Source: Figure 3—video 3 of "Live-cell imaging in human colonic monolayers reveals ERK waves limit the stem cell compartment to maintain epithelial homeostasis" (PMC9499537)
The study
The authors grow patient-derived human colon organoids as flat, single-layer cultures and use live reporters to follow ERK kinase activity, cell movement and cell death in single cells.

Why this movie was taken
It is the drug-treated partner of a DMSO-only movie. The cells are GiLA1, a line derived from a human colonic polyp, treated with the EGFR inhibitor gefitinib (10 µM in the movie caption; the related figure legend says 5 µM). Left panel (label 640S): H2B-iRFP670, marking nuclei, in purple. Right panel (label 561S): the same field, ERK-KTR-mRuby2, in white. This reporter shuttles with ERK activity: mostly nuclear signal means low ERK activity, mostly cytoplasmic signal means high activity. The caption gives one image every 15 min for 105 min, but the printed clock runs from 0 to 120 min. Scale bar 100 µm.

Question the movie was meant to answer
When EGFR is inhibited, what do ERK activity and the positions of cells around a dying cell do over time?

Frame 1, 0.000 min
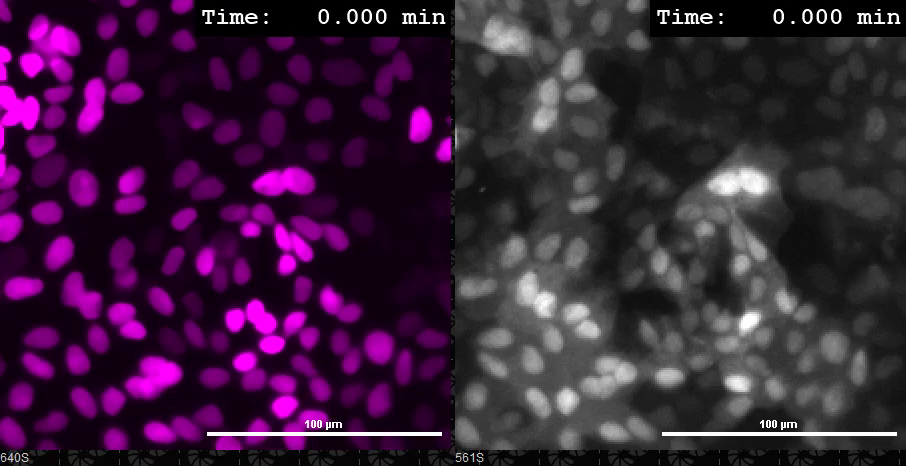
These human colonic polyp cells form a single-layer epithelium that must replace dying cells without opening a gap. ERK, acting downstream of EGFR, Ras, Raf and MEK, helps coordinate that response. The parent study found that an apoptotic cell can trigger a wave of ERK activity in its neighbours, probably through EGFR ligands, and neighbours may move in to close the site. Gefitinib blocks the EGFR kinase, so this movie tests whether ERK activation and movement around a dying cell need that receptor.

At this first time point most readable cells appear to have low ERK activity: ERK-KTR is brighter in the nucleus than in the surrounding cytoplasm, as expected when little ERK is available to phosphorylate the reporter and favour its export. This fits EGFR inhibition, although one frame cannot show what the drug changed. Absolute brightness varies widely because cells express different amounts of reporter, so only the nuclear-to-cytoplasmic balance is informative, and it is hard to judge in the faintest cells.

H2B shows mostly smooth, oval interphase nuclei, crowded in places and probably overlapping in the brightest clusters. No nucleus is clearly fragmented, so the dying cell cannot yet be identified with confidence.

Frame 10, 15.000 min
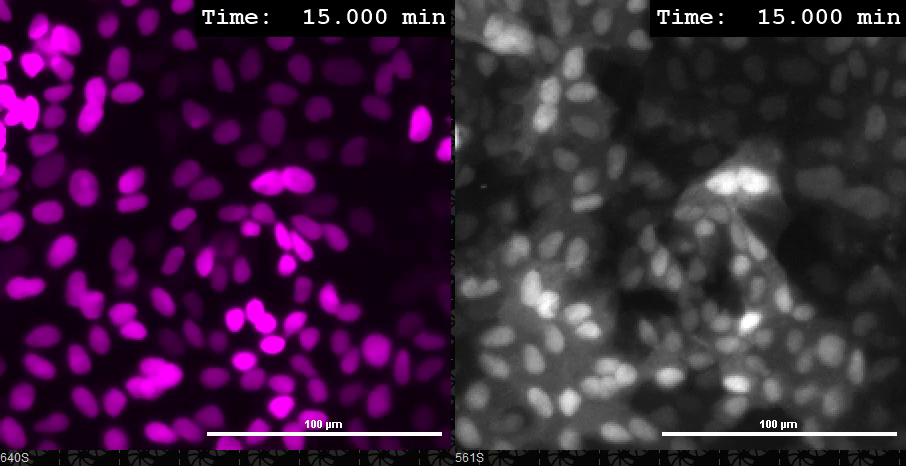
The monolayer stays quiet over these 15 minutes: ERK activity remains low and the cells barely rearrange. In the cells that can be read, ERK-KTR is still brighter in the nucleus than in the cytoplasm, and no cluster of neighbours has exported it. The reporter can move within minutes of ERK activation, so sustained activation should be visible by now, although a brief pulse between images could be missed. This fits continued EGFR block, but without a clear dying cell it does not yet test whether gefitinib prevents neighbours from responding.

One cell near the centre of the sheet stands out. Its nucleus covers only about 30 µm², against roughly 40 to 70 µm² for those around it, and is bright in both H2B and ERK-KTR. It may be starting to condense, but it has hardly changed since 0 min, so a naturally small nucleus is also possible. No nucleus has fragmented. Nuclei typically shift by only about half a micrometre and keep the same neighbours, which fits small adjustments within the sheet and is too little to call movement toward a death site.

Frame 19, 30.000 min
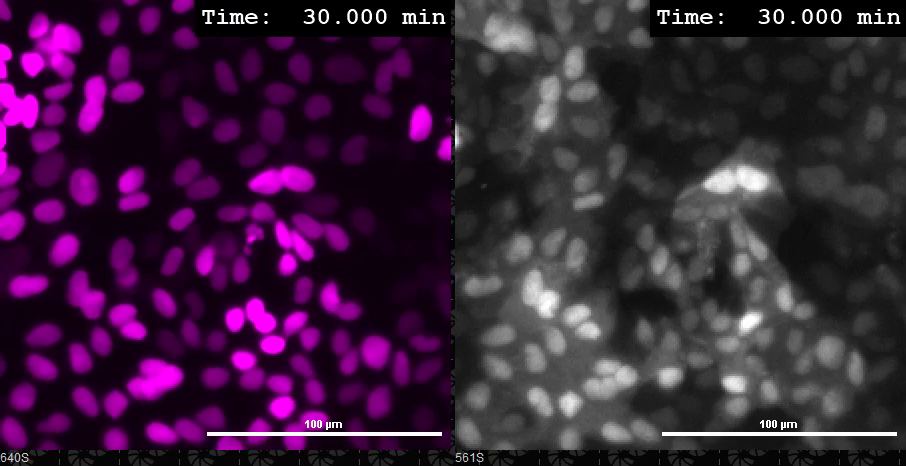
One cell in the centre of the sheet has now died, almost certainly by apoptosis. Its small, compact nucleus has broken within one 15-minute interval into several H2B-positive lobes and bodies. Its ERK-KTR signal has also lost its nuclear form and become a grainy trail of small fragments, so the whole cell is breaking up. In other cells, caspases drive this by cleaving the nuclear lamina and activating ROCK1, whose actomyosin contraction tears the nucleus and blebs the cell (PMC8508646); no caspase is reported here. The nucleus was already compact at 0 and 15 min, which suggests, but does not prove, that condensation had begun before the movie did.

The neighbours have not clearly responded. Their ERK-KTR remains mostly nuclear, and their nuclei have not converged on the remains. This fits gefitinib blocking an EGFR-dependent signal, but fragmentation may be only minutes old, so the following images are the real test.

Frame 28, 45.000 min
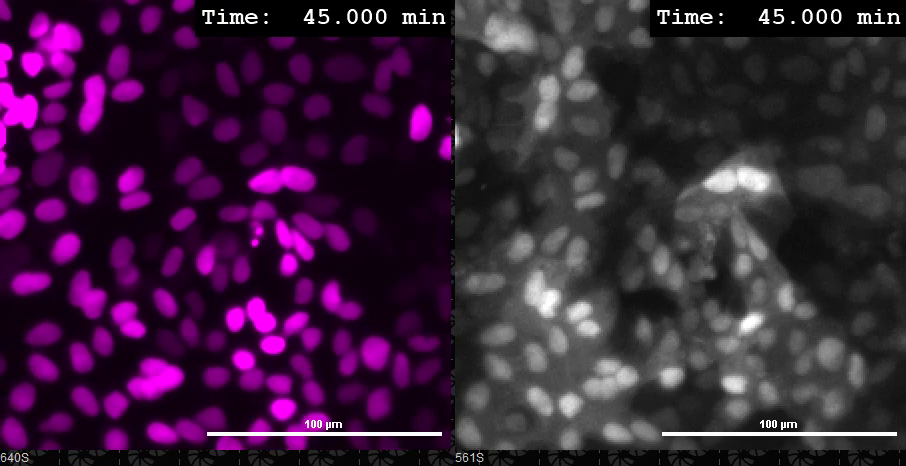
The dead cell keeps breaking down while the sheet around it shows no ERK response. Its nuclear remains have gone from a loose, irregular cluster to a few smaller, rounder H2B bodies, one of them compact and bright, as expected when condensed chromatin is packaged into apoptotic bodies. Besides the grainy ERK-KTR debris, a lobed ERK-KTR body about 5 µm across, with little H2B, now sits against the nucleus of a neighbour at the far end of the trail. It is probably a piece of the dead cell's cytoplasm, so reporter and chromatin are being parcelled into different bodies.

The nearest neighbours still hold ERK-KTR mainly in their nuclei, now 15 to 30 minutes after the nucleus broke up. In the DMSO partner movie, a wave of ERK-KTR export appears at its centre within one 15-minute interval and reaches about half the cells within two. The silence here therefore counts more strongly for EGFR block, although a pulse between images could be missed. Neighbouring nuclei do not converge on the remains. The weak ERK-KTR area beside the debris persists, but it could hold low-expressing cells, so it is not proof of an open gap.

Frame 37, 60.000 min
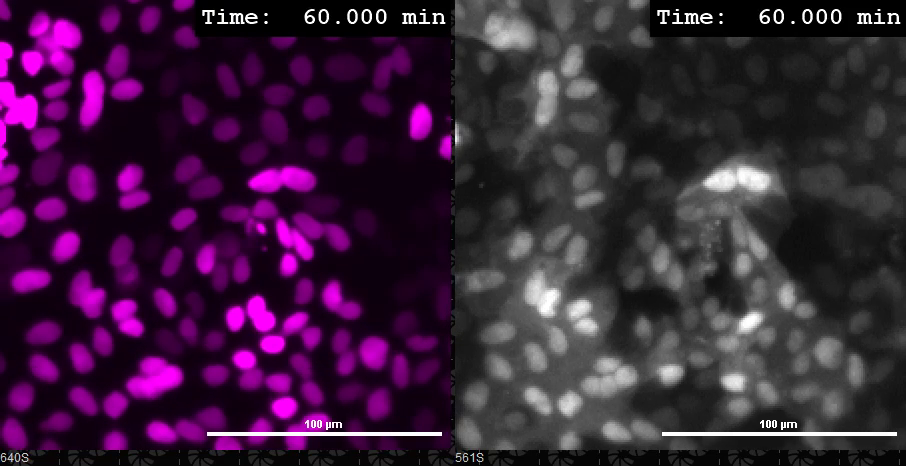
The dead cell is still coming apart, and the living sheet around it still does not react. Its H2B bodies have changed places and shape: the compact bright one is gone from its earlier position, leaving a slightly elongated body, a smaller one and faint material nearby. The ERK-KTR debris has also gone from a clumped trail to a looser column of separate dots. The cell has probably finished blebbing into membrane-bound fragments that are only loosely held. They may lie on top of the sheet or be starting to enter neighbours, but these images cannot show their depth.

The nearest neighbours keep ERK-KTR mainly nuclear, now 30 to 45 minutes after the nucleus broke up. A delayed but sustained ERK response is therefore less likely, which further supports EGFR block. Their nuclei shift only slightly, with no shared movement inward, and the weak ERK-KTR area beside the debris has not clearly narrowed. Dismantling the dying cell evidently continues without the neighbours' ERK response.

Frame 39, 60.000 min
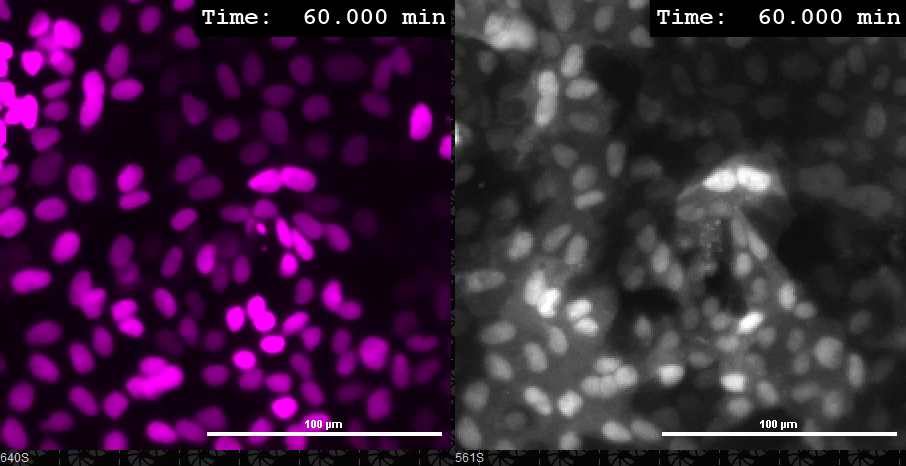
The system has not moved on: the clock still reads 60 min, and this is the same image of the sheet, so no biological time has passed. The dead cell's H2B bodies and ERK-KTR debris are where they were, and the neighbours still hold ERK-KTR mainly in their nuclei. Because this is not a new sample, the unchanged low ERK activity and lack of inward movement add nothing to the case for EGFR block. The evidence still stops 30 to 45 minutes after the nucleus broke up. Whether the neighbours respond late, or the remains are extruded or taken up, depends on the next time point.

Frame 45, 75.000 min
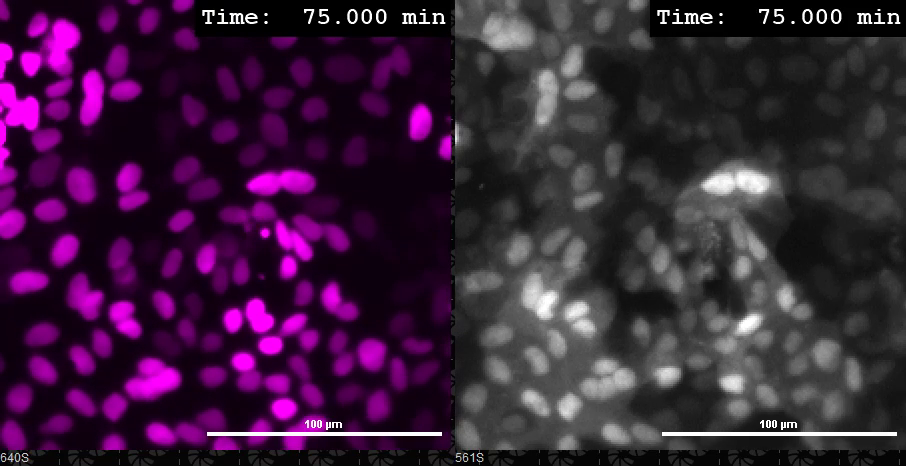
The dead cell's remains are still being rearranged, while the living cells around them stay quiet. The elongated H2B body has become a small, round, bright sphere in nearly the same place, probably condensed chromatin rounding up inside an apoptotic body, although an elongated body turning on its end could look similar. The smaller body is gone from beside it, and a similar one lies about 12 µm away. If it is the same fragment, it has moved far more than the neighbouring nuclei, which suggests loosely held debris, perhaps on top of the sheet. The ERK-KTR debris has regrouped from a column of dots into a broader grainy patch, and the ERK-KTR-rich body still lies against the neighbouring nucleus, so the site has not been cleared.

Neighbours still keep ERK-KTR mainly nuclear, now 45 to 60 minutes after fragmentation. Nuclei shift by less than 1 µm, mostly in a direction shared across the sheet, so they are not converging. This extends the case that blocking EGFR prevents both responses.

Far from the death site, in the crowded cluster, a blurred, very bright H2B patch has begun to slide over an adjacent oval nucleus, probably a loosely attached cell lying above the sheet.

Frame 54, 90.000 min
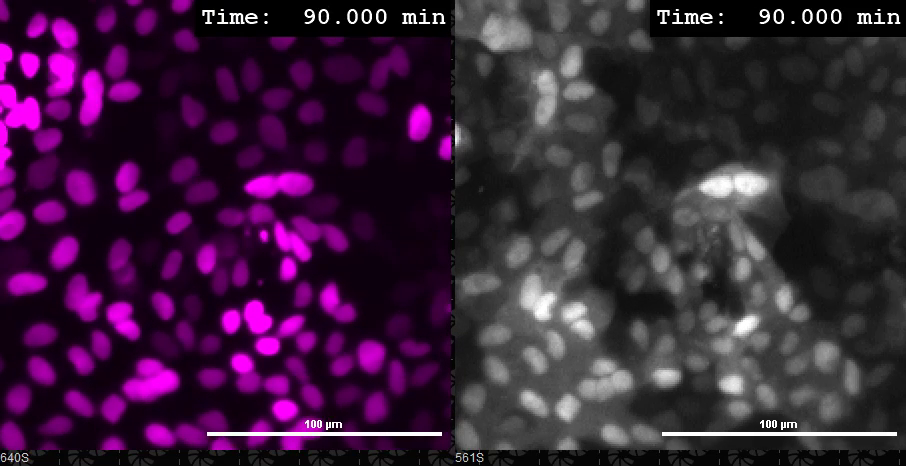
The dead cell's remains are still loose and uncleared, while the living neighbours show no ERK response. The round H2B body has become slightly elongated again and has a faint fragment beside it, so the earlier rounding was more likely a body turning or shifting than lasting chromatin condensation. The small distant body has moved about 2 µm, somewhat more than the nuclei around it, and the ERK-KTR debris has spread into coarser, separate grains. The ERK-KTR-rich body has become more compact and brighter and now overlaps the edge of the neighbouring nucleus. That neighbour may be taking it up, as epithelial cells can do with apoptotic bodies (PMC5712531), but a body lying on top of the cell would look the same.

Neighbours keep ERK-KTR mainly nuclear, now 60 to 75 minutes after fragmentation, with no convergence and no clear narrowing of the weak-signal area.

In the crowded cluster, the very bright H2B patch has moved on by roughly 12 µm, uncovering an ordinary oval nucleus. A loosely attached cell is probably crossing over its neighbours. Its distance from the death and its isolation argue against a coordinated response.

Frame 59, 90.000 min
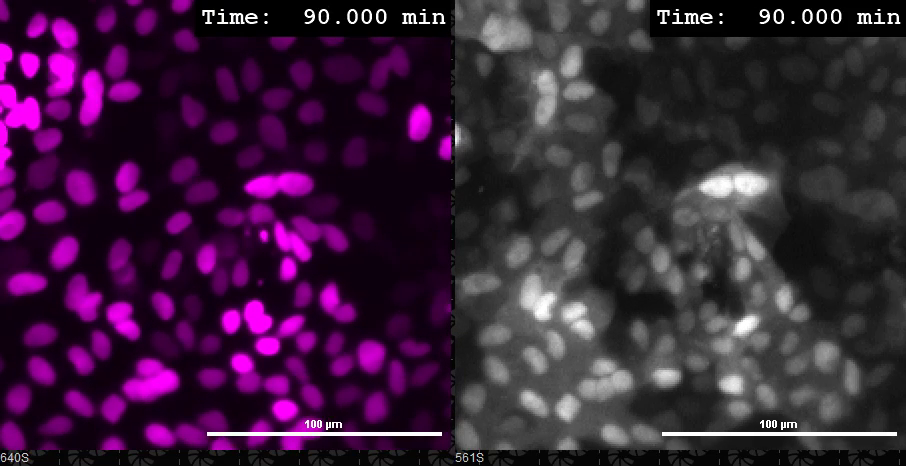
The system has not advanced: the clock still reads 90 min and this is the same image of the sheet, so no biological time has passed. The dead cell's H2B bodies, its ERK-KTR debris and the neighbouring nuclei are all where they were, and the neighbours still hold ERK-KTR mainly in their nuclei.

This stillness is therefore not further evidence that EGFR block silences the neighbours, nor that the apoptotic bodies have settled or been taken up. The record of low ERK activity without inward movement still ends 60 to 75 minutes after the nucleus broke up. Whether the living cells eventually clear the remains or close in without an ERK response has to be judged from the next time point.

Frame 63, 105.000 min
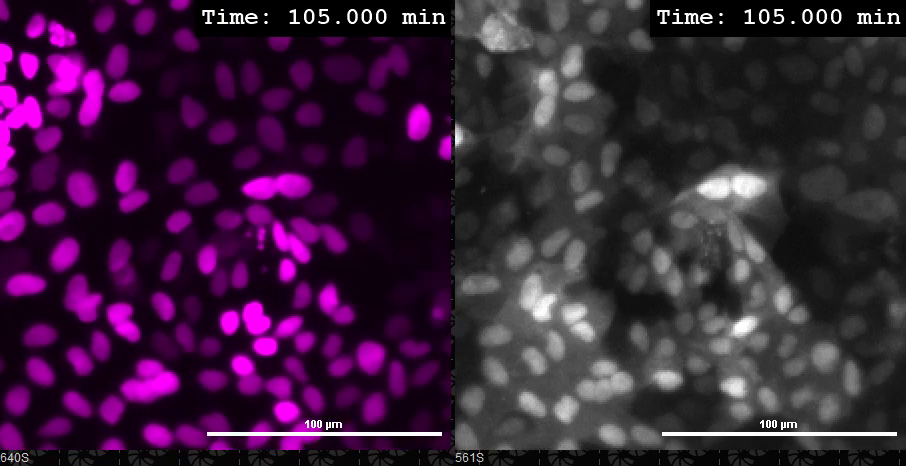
A second cell now appears to be dying by apoptosis, in the crowded cluster roughly 120 µm from the first. Its H2B nucleus, the one uncovered at 90 min, was a smooth oval and is now a clump of small bright lobes, while the ERK-KTR patch over it has turned grainy. Nuclear breakup again takes under 15 minutes, so EGFR block evidently does not stop this execution step. Whether gefitinib promoted the death cannot be told from one movie. Nearby cells still hold ERK-KTR in their nuclei, but it is too early to judge their response. A compact, bright H2B body about 4 µm across, with bright ERK-KTR, has also come in from the edge of the field, about 85 µm from the first death. It is probably debris from another dead cell outside the view.

At the first site, the main H2B body has given way to several smaller ones, so its chromatin is probably still splitting into finer apoptotic bodies. The separate small body lies about 6 µm closer, if it is the same one, which again suggests loose debris. Most neighbours there keep ERK-KTR mainly nuclear, now 75 to 90 minutes after fragmentation, and do not converge. One very faint cell next to the debris differs: its H2B signal has spread toward the remains and its central ERK-KTR spot has become diffuse. It may be stretching over the site or activating ERK, but it is too faint and blurred to decide.

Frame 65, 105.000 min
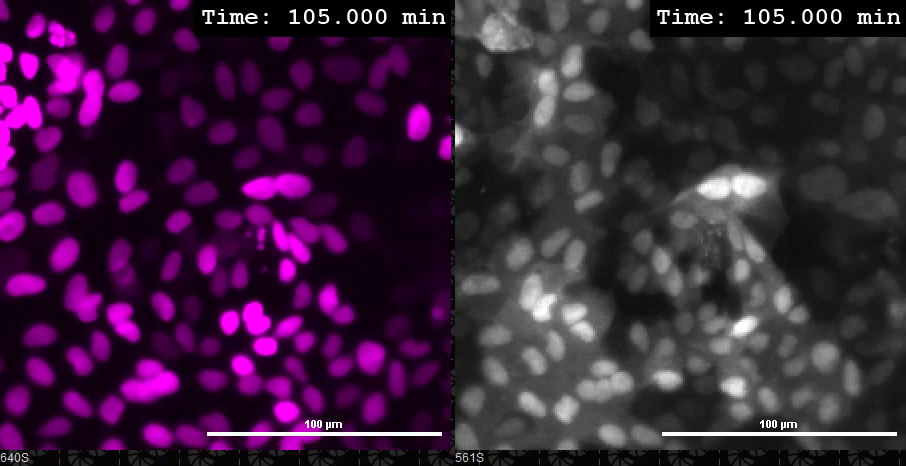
The system has not advanced: the clock still reads 105 min and this is the same image of the sheet, so no biological time has passed. The first dead cell's small H2B bodies and grainy ERK-KTR debris are where they were, and its neighbours still hold ERK-KTR mainly in their nuclei.

The second probable death also gains no support. Its lobed H2B clump and grainy ERK-KTR patch are unchanged only because the sample is not new, so apoptosis there still rests on a single time point. Nor can this image show whether the cells around it will activate ERK. The record of low ERK activity without inward movement at the first site still ends 75 to 90 minutes after the nucleus broke up. The next time point is needed to see whether the second nucleus disperses into apoptotic bodies and whether its neighbours also stay silent.

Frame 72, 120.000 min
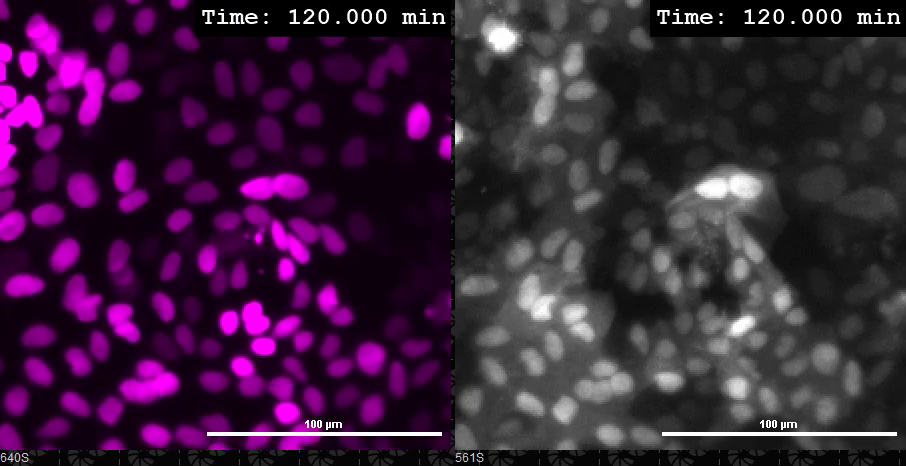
The second dying cell, in the crowded cluster, has probably contracted into a compact corpse. Its broad, grainy ERK-KTR patch has become a smaller, very bright mass, and the lobed H2B clump is gone from its earlier place. A smoother bright H2B signal lies about 8 µm away under that mass, but overlapping nuclei make its identity uncertain. Blebbing followed by shrinkage fits apoptosis; mitotic rounding would not easily explain the earlier grainy ERK-KTR. Readable cells nearby still keep ERK-KTR nuclear. The debris at the edge of the field has moved further in, with more bright ERK-KTR behind it, which supports a third corpse just outside the view.

At the first site, a compact H2B body with a few small fragments has replaced the cluster. The earlier idea of continued splitting is therefore weakened: loose bodies may be regrouping or turning. Grainy ERK-KTR debris remains, so clearance is incomplete. The faint neighbour beside it has stretched further toward the remains.

Apart from that cell, neighbours there still show low ERK activity 90 to 105 minutes after fragmentation, and the nuclei within 45 µm have moved inward by less than 0.5 µm on average since 0 min. In the DMSO partner, a wave turned ERK on in about half the cells and nuclei within 45 µm of its centre ended about 10 µm closer. Apoptotic breakup thus proceeds here without a visible ERK wave, which supports the wave needing EGFR.

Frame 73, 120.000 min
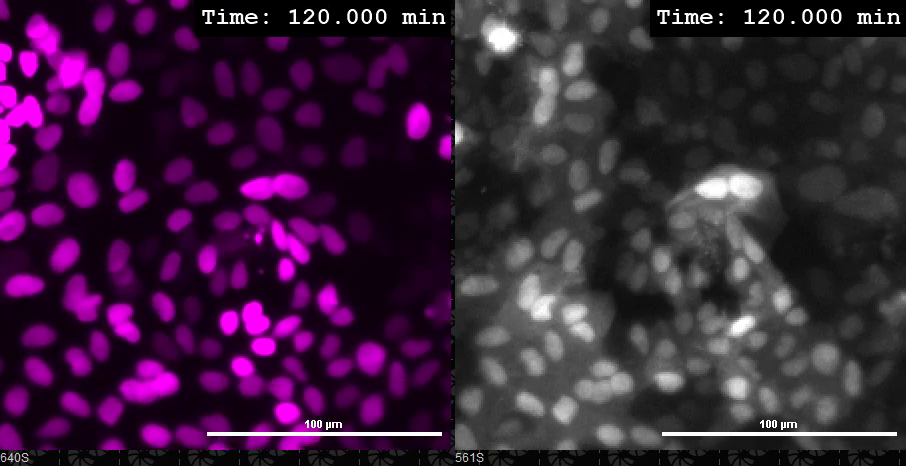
The system has not advanced: the clock still reads 120 min and this is the same image of the sheet, so no biological time has passed. The first dead cell's compact H2B body and grainy ERK-KTR debris are where they were, its readable neighbours still hold ERK-KTR mainly in their nuclei, and the probable second corpse is unchanged.

The printed clock ends here, so the record closes with the first cell's remains uncleared and its neighbours showing neither an ERK wave nor collective inward movement 90 to 105 minutes after its nucleus broke up. The second death was followed for at most 30 minutes in a crowded cluster, so it adds little. Apoptotic breakup evidently runs without a visible ERK wave around it. The DMSO partner shows that the same kind of monolayer can produce both a wave and convergence, so a signal that needs EGFR is the simplest reading. A pulse between images, or a death that would have triggered nothing anyway, is still not excluded by one movie of each kind.

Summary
In this colonic epithelium, ERK acts downstream of EGFR, and the parent study found that a dying cell can trigger an ERK wave in its neighbours. Under gefitinib, readable cells already held ERK-KTR mainly in their nuclei at 0 min, meaning low ERK activity, and kept it there through 120 min. Between 15 and 30 min a central cell's small, compact nucleus broke into H2B bodies and its ERK-KTR became granular, almost certainly apoptosis. From 45 to 120 min the remains changed shape and arrangement, as loosely held apoptotic bodies would, but were not cleared; one ERK-KTR-rich body came to overlap a neighbour's nucleus. The surrounding cells showed neither an ERK wave nor coordinated inward movement, although one very faint neighbour stretched toward the debris after 90 min. Between 90 and 105 min a second probable apoptosis began in a crowded cluster about 120 µm away; by 120 min its broad ERK-KTR patch had contracted into a compact, bright mass. Debris of a possible third corpse entered at the edge of the field. The machinery that dismantles a cell therefore ran without a visible ERK wave around it.

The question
With EGFR inhibited, neighbours of the first dying cell kept ERK-KTR mainly nuclear from 30 to 120 min, so no ERK wave was seen up to 90–105 min after fragmentation. The median nuclear-to-cytoplasmic ERK-KTR ratio across the field stayed between 1.55 and 1.64. Nuclei within 45 µm of the death moved inward by less than 0.5 µm on average, with some a few micrometres closer and others farther away, so there was no convergence. The DMSO partner shows what the same measurements look like when the wave runs: the ratio fell from 1.42 at 0 min to 1.06 at 30 min and recovered by 75 min, and nuclei within 45 µm of the wave's centre ended about 10 µm closer. The contrast supports a wave and a movement that both need EGFR, and in other epithelia such waves depend on EGFR and matrix metalloproteinases (PMC11308913). A brief pulse between images could be missed, faint cells are hard to read, and each condition is one movie, so more deaths are needed.

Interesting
The first cell's debris persisted for at least 90 min. Without EGFR signalling, neighbours may extrude or engulf corpses poorly, or clearance may simply be slow here; the body overlapping a neighbour's nucleus and the stretching faint cell could be slow local clearance. Persistence is clear; the cause is uncertain. Confocal stacks with membrane and actin markers, with and without drug, would show depth, engulfment and closure.

The two corpses looked different: the first scattered into grains, while the second became compact. Crowding might confine a corpse, or the second might be at another stage or dying differently. My confidence is low because overlap obscures it. Caspase-3/7 and membrane-permeability reporters, followed longer at measured densities, could decide.

A bright H2B patch in the crowded cluster began to slide between 60 and 75 min and moved about 12 µm more by 90 min, uncovering the nucleus that broke up next. Crowding may have expelled a loosely attached cell and strained its neighbour, or the order may be chance. The displacement is fairly clear; the link is speculative. Faster three-dimensional imaging and controlled compression could test it.

